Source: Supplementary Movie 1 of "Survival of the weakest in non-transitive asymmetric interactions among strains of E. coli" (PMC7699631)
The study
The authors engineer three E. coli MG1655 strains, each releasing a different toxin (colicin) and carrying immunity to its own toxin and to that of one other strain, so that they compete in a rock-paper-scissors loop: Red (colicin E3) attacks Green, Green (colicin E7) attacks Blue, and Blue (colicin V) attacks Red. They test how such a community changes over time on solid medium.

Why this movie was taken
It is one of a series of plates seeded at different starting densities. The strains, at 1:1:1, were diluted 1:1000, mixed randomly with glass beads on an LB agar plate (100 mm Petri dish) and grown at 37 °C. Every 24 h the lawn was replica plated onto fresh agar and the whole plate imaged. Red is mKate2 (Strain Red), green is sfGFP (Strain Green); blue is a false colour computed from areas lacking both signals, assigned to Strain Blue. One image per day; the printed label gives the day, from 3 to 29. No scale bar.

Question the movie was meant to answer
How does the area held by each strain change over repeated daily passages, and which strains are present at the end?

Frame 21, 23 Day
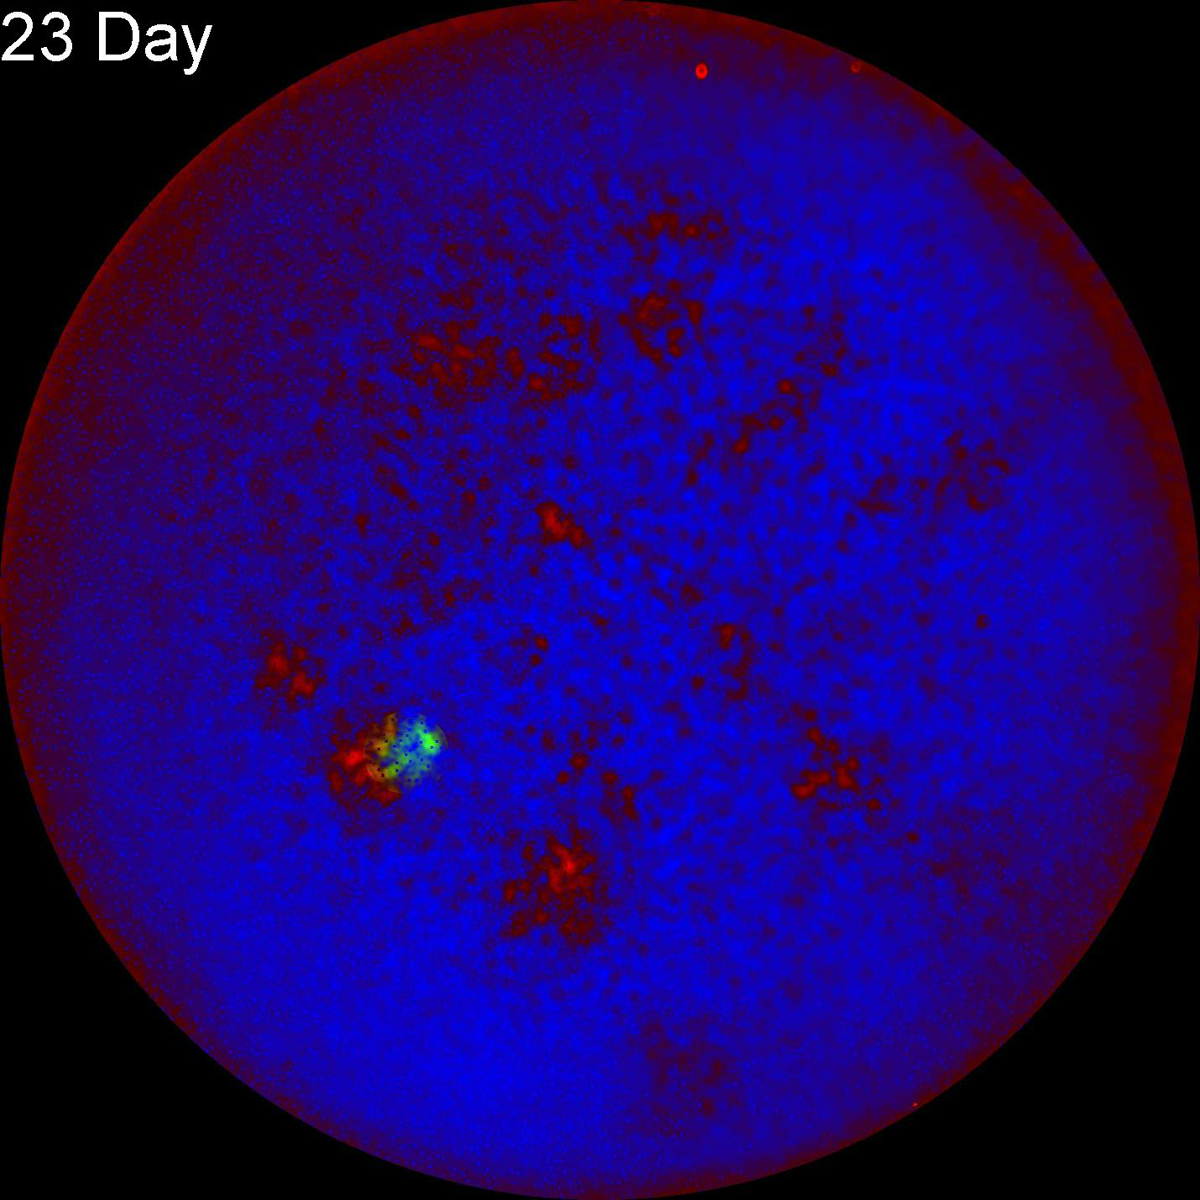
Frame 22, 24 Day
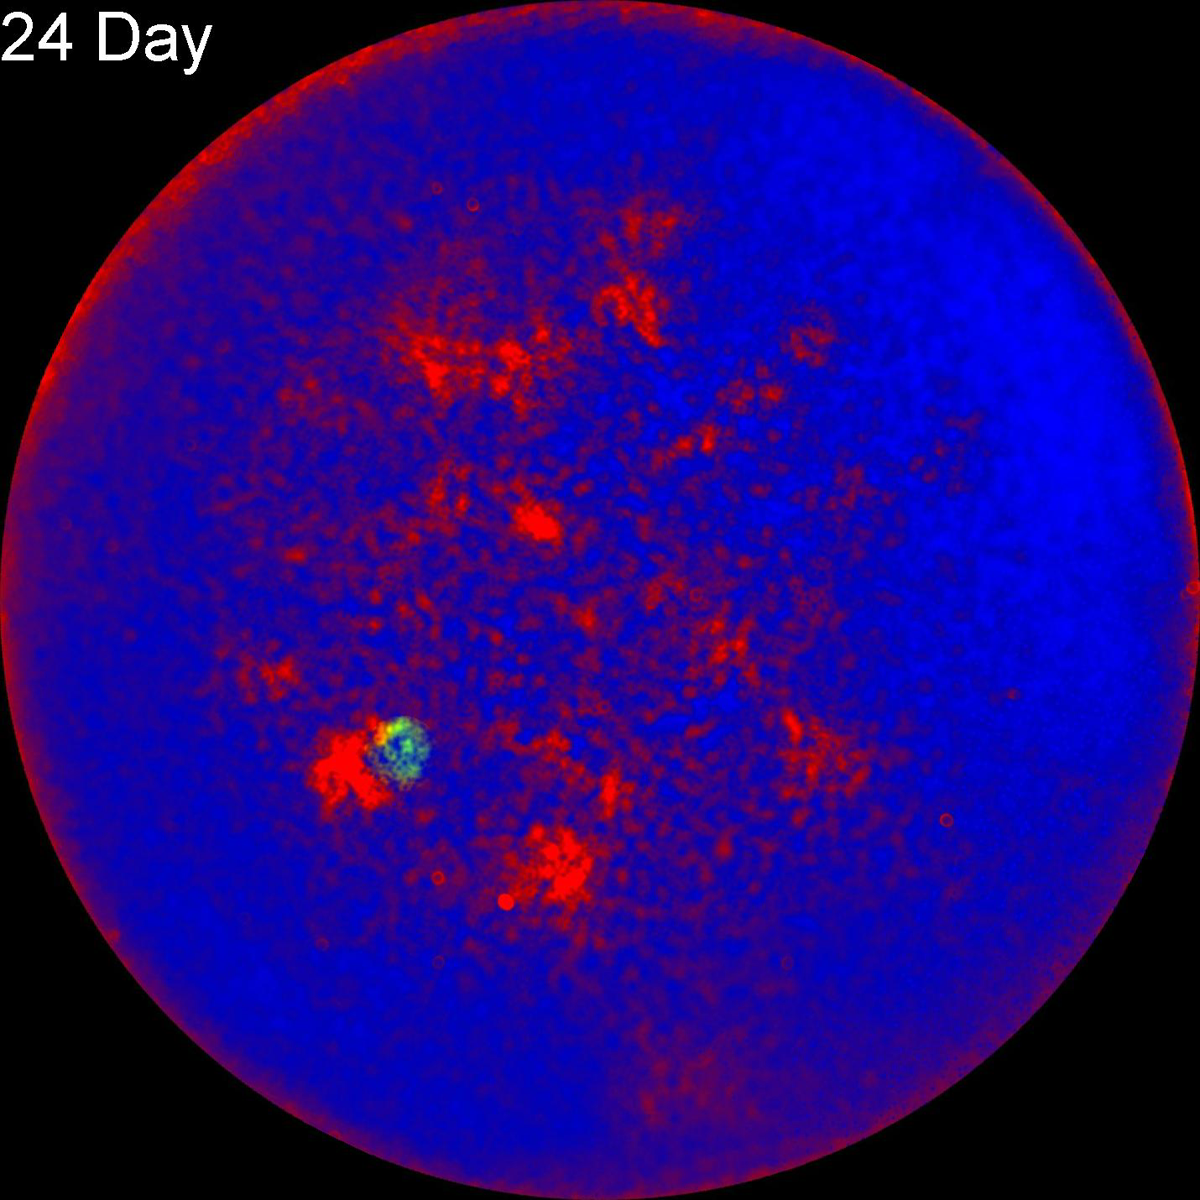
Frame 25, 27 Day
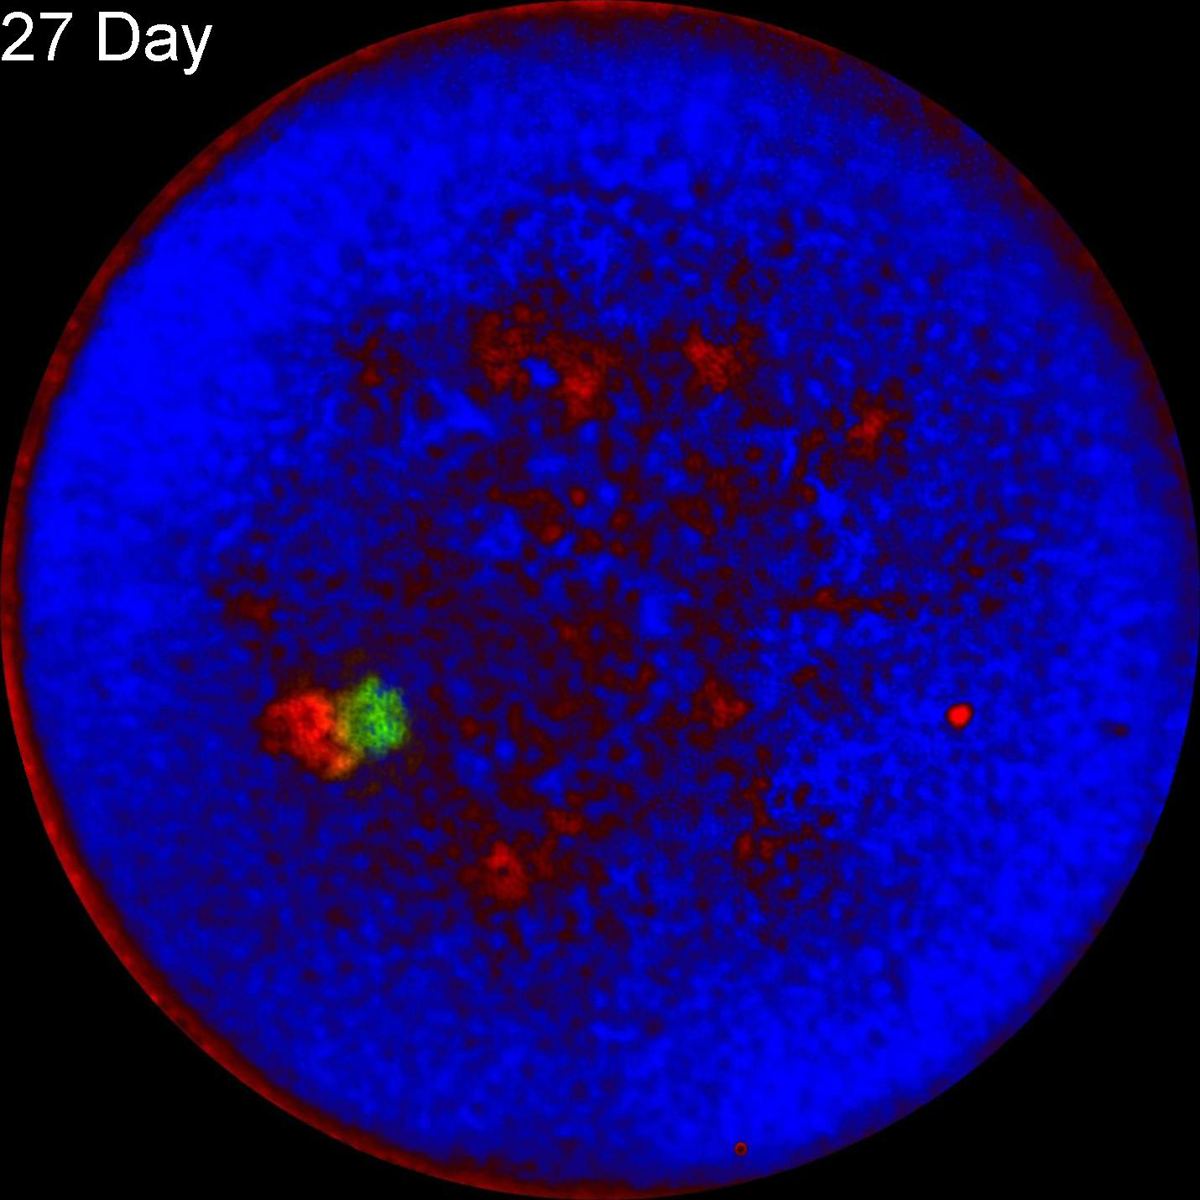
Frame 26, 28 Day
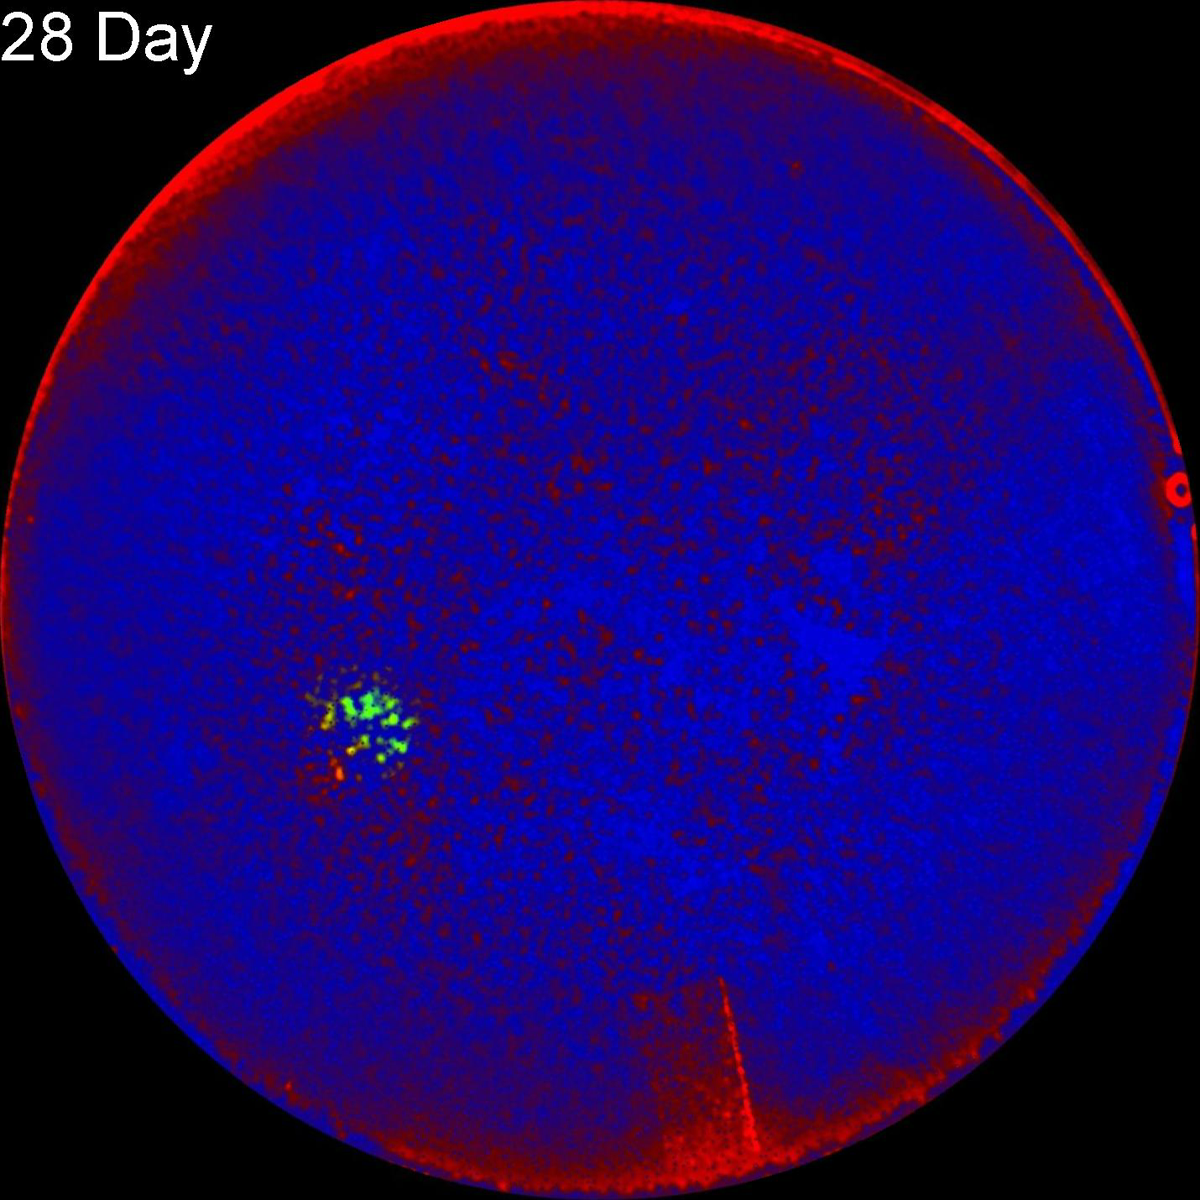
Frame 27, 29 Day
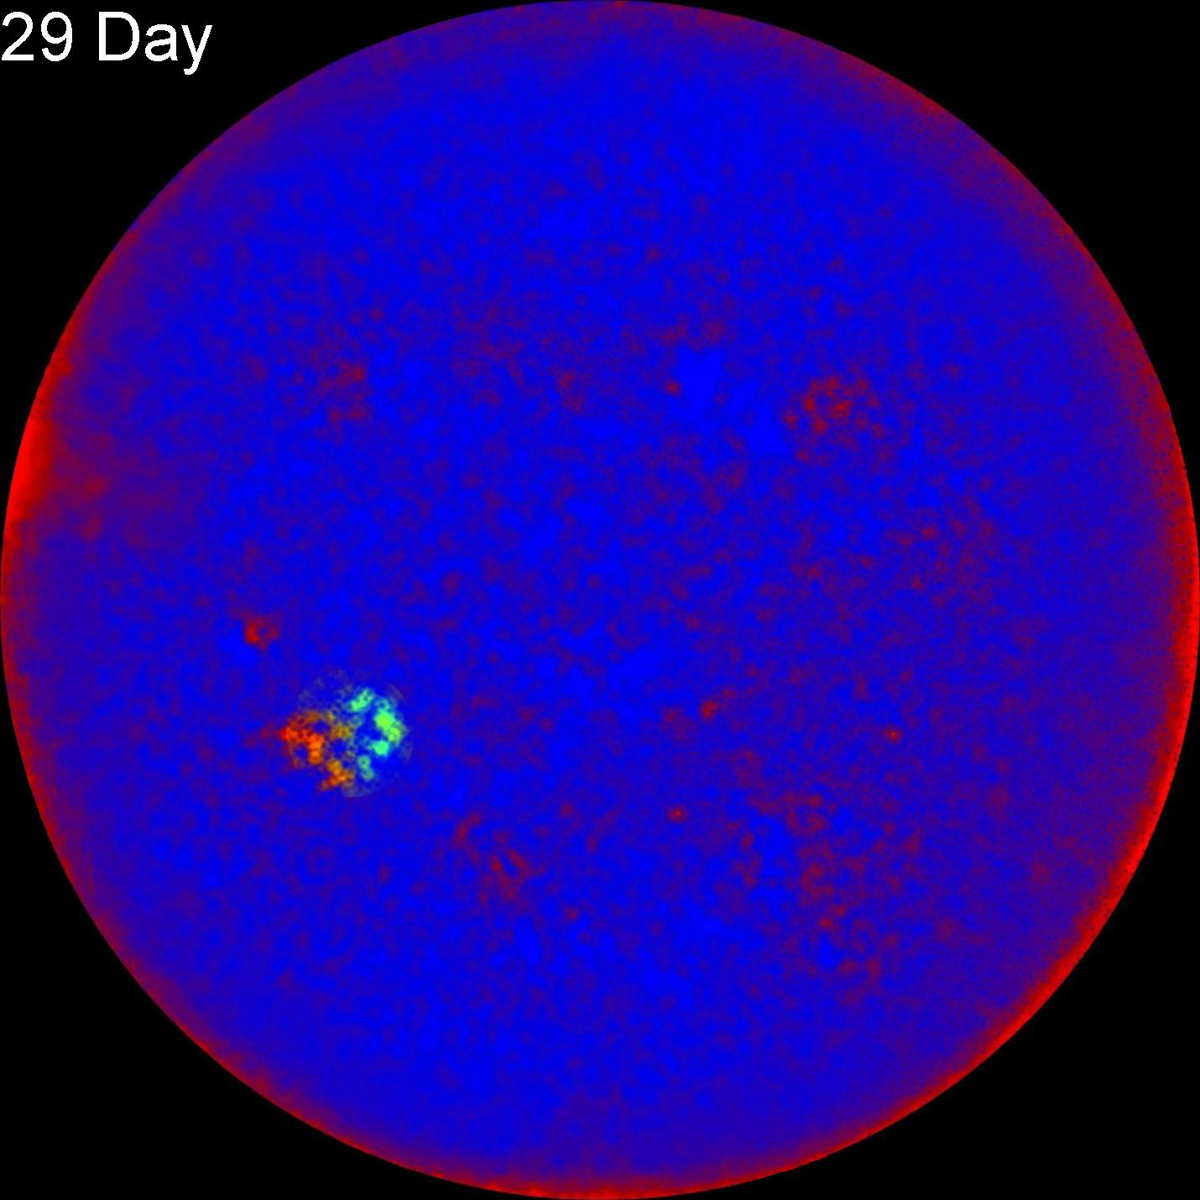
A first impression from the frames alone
A three-strain junction that should travel stays pinned for ten passages. Frames: from day 20 to day 29 Green keeps the inner side and Red the outer side, and the pair stays on the same ground apart from movements shared with the whole plate. Established knowledge: with cyclic dominance, Red should advance into Green, Green into Blue, and Blue into the back of Red, so an enclosed pair should move in Green's direction or spiral at its two triple points. Inference: at least one of the three fronts is stalled. Candidate causes are an E3-resistant Green, a colicin V-tolerant Red, a Blue resistant to E7, a toxin-inhibited gap between strains, or too little growth per day at a dense border. The notes call it a lasting border but do not ask why the cycle stopped turning.

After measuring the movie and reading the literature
Red stopped eating Green while Green grew
On one plate, over the last ten daily passages, the only clear patch of Green bacteria spread into Blue ground although it touched Red, the strain meant to kill it, and the Red-Green border never moved towards Green.

First, what could not be tested: the cause. No cells were re-isolated, no ancestral strains were set in this geometry, and there is one pair on one plate.

Three strains that kill in a circle should not leave a quiet border. Red should advance into Green, Green into Blue, and Blue into the back of Red. The first reader saw the last Red-Green pair sitting still for ten passages.

I registered nine of the ten days on Red texture outside the pair; day 28 could not be registered. Half of the observation holds. Green is on the same side of Red in 9 of 9 days, and in 0 of 8 later days is the Red-Green border nearer Green than on day 20. Its slope, -1.1 +/- 0.8 px per day, is close to zero given residuals of up to 17 px on late days. But the pair is not pinned. Green's far edge is further into Blue than on day 20 in 8 of 8 days, and Green's area grows at two of three thresholds; at the strictest the trend is unclear, and Green dips at both ends of the series. Red's outer edge does not recede, while 7 of 7 other large Red clusters lost contrast relative to it. Both strains drift down the image by about 20 px, partly registration error, so I do not use the lower edge.

Earlier on the plate 2 of 2 Green patches measured lost about 80% of their area between days 6 and 12, but these were surrounded by Red, so the comparison is loose. On the 1:10,000 plate the last central Green beside Red was undetected from day 20. In the authors' one lattice run with an enclosed pair, Red ate through Green, though lattice time cannot be safely matched to passages.

The paper says Green invaded Blue and Red could then invade Green, and shows the pair on days 20 and 28. The movie supports the first step, not the second, for days 20-29.

Local protection at a one-sided border is my best guess, since colicin refuges are known (PMC7870943). E3-insensitive Green or a weak local Red is almost as likely, and a normal chase too slow to see remains possible. The result is modest: one stalled front beside one moving front, not called out in the paper, of a known kind.

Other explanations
(1) E3-insensitive Green, or local Red delivering too little E3: about 30%. FOR: Green survived two weeks of attack and was near or below detection on days 14-19, a bottleneck favouring resistance; E colicins share the BtuB receptor (established knowledge; abstracts in a check, papers not opened). AGAINST or missing: no isolates, no test, one patch, ancestry not traced.
(2) Ordinary cyclic chase, too slow or noisy to see in ten passages: about 25%. FOR: residuals of 5-17 px on late days; lattice Movie 6 angle stays near -103 degrees at samples 151-181 before reaching -60 (contaminated by nearby Red specks, time conversion uncertain); at the 60% threshold Green's inner edge moves slightly away from Red. AGAINST: 0 of 8 later days show the border nearer Green; Red eliminated Green in 5 days in paired grids (Fig. 2e).
(3) Colicin-V-tolerant paired Red: under 10%; explains the persisting Red only.
(4) E7-resistant Blue: under 5%; Green advances into Blue.
(5) Display or registration artefact: about 5% for the stall; higher for exact areas, since gain, background and sharpening change daily.

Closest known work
Nearest opened: PMC7870943 (passages): side-by-side printing of E. coli colicin strains makes refuges for susceptible strains; cells nearest a producer mop up toxin. Same: protection at a producer border. Different: sub-millimetre, one growth period, no cyclic trio. PMC7699631 (opened): same pair shown, described as cyclic invasion, no front speeds. Not opened, search abstracts only: PMC4032534 (range expansion of toxin-producing, sensitive and resistant E. coli), PMC7274471 (modelled corpse barriers, T6SS), PMC5137108 (cyclic model with site-specific invasion rates), PMC3050690 (BtuB level and colicin resistance). Left as new: one measured case of a stalled Red-Green front beside a moving Green-Blue front.

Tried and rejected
Raw centroids (plates rotate and shift, e.g. about 19 degrees between days 22 and 23). Day 28 (not registrable). Fixed-threshold areas on the main pair (gain changes daily). Blue as an independent channel. A toxin-cleared gap wider than the blur (Red and Green profiles overlap at the border). Green's lower-edge speed (the whole pair drifts that way). Tracing Green's ancestry through days 13-19 (ambiguous). Claim that Green grows at every threshold (withdrawn: not clear at 60%).

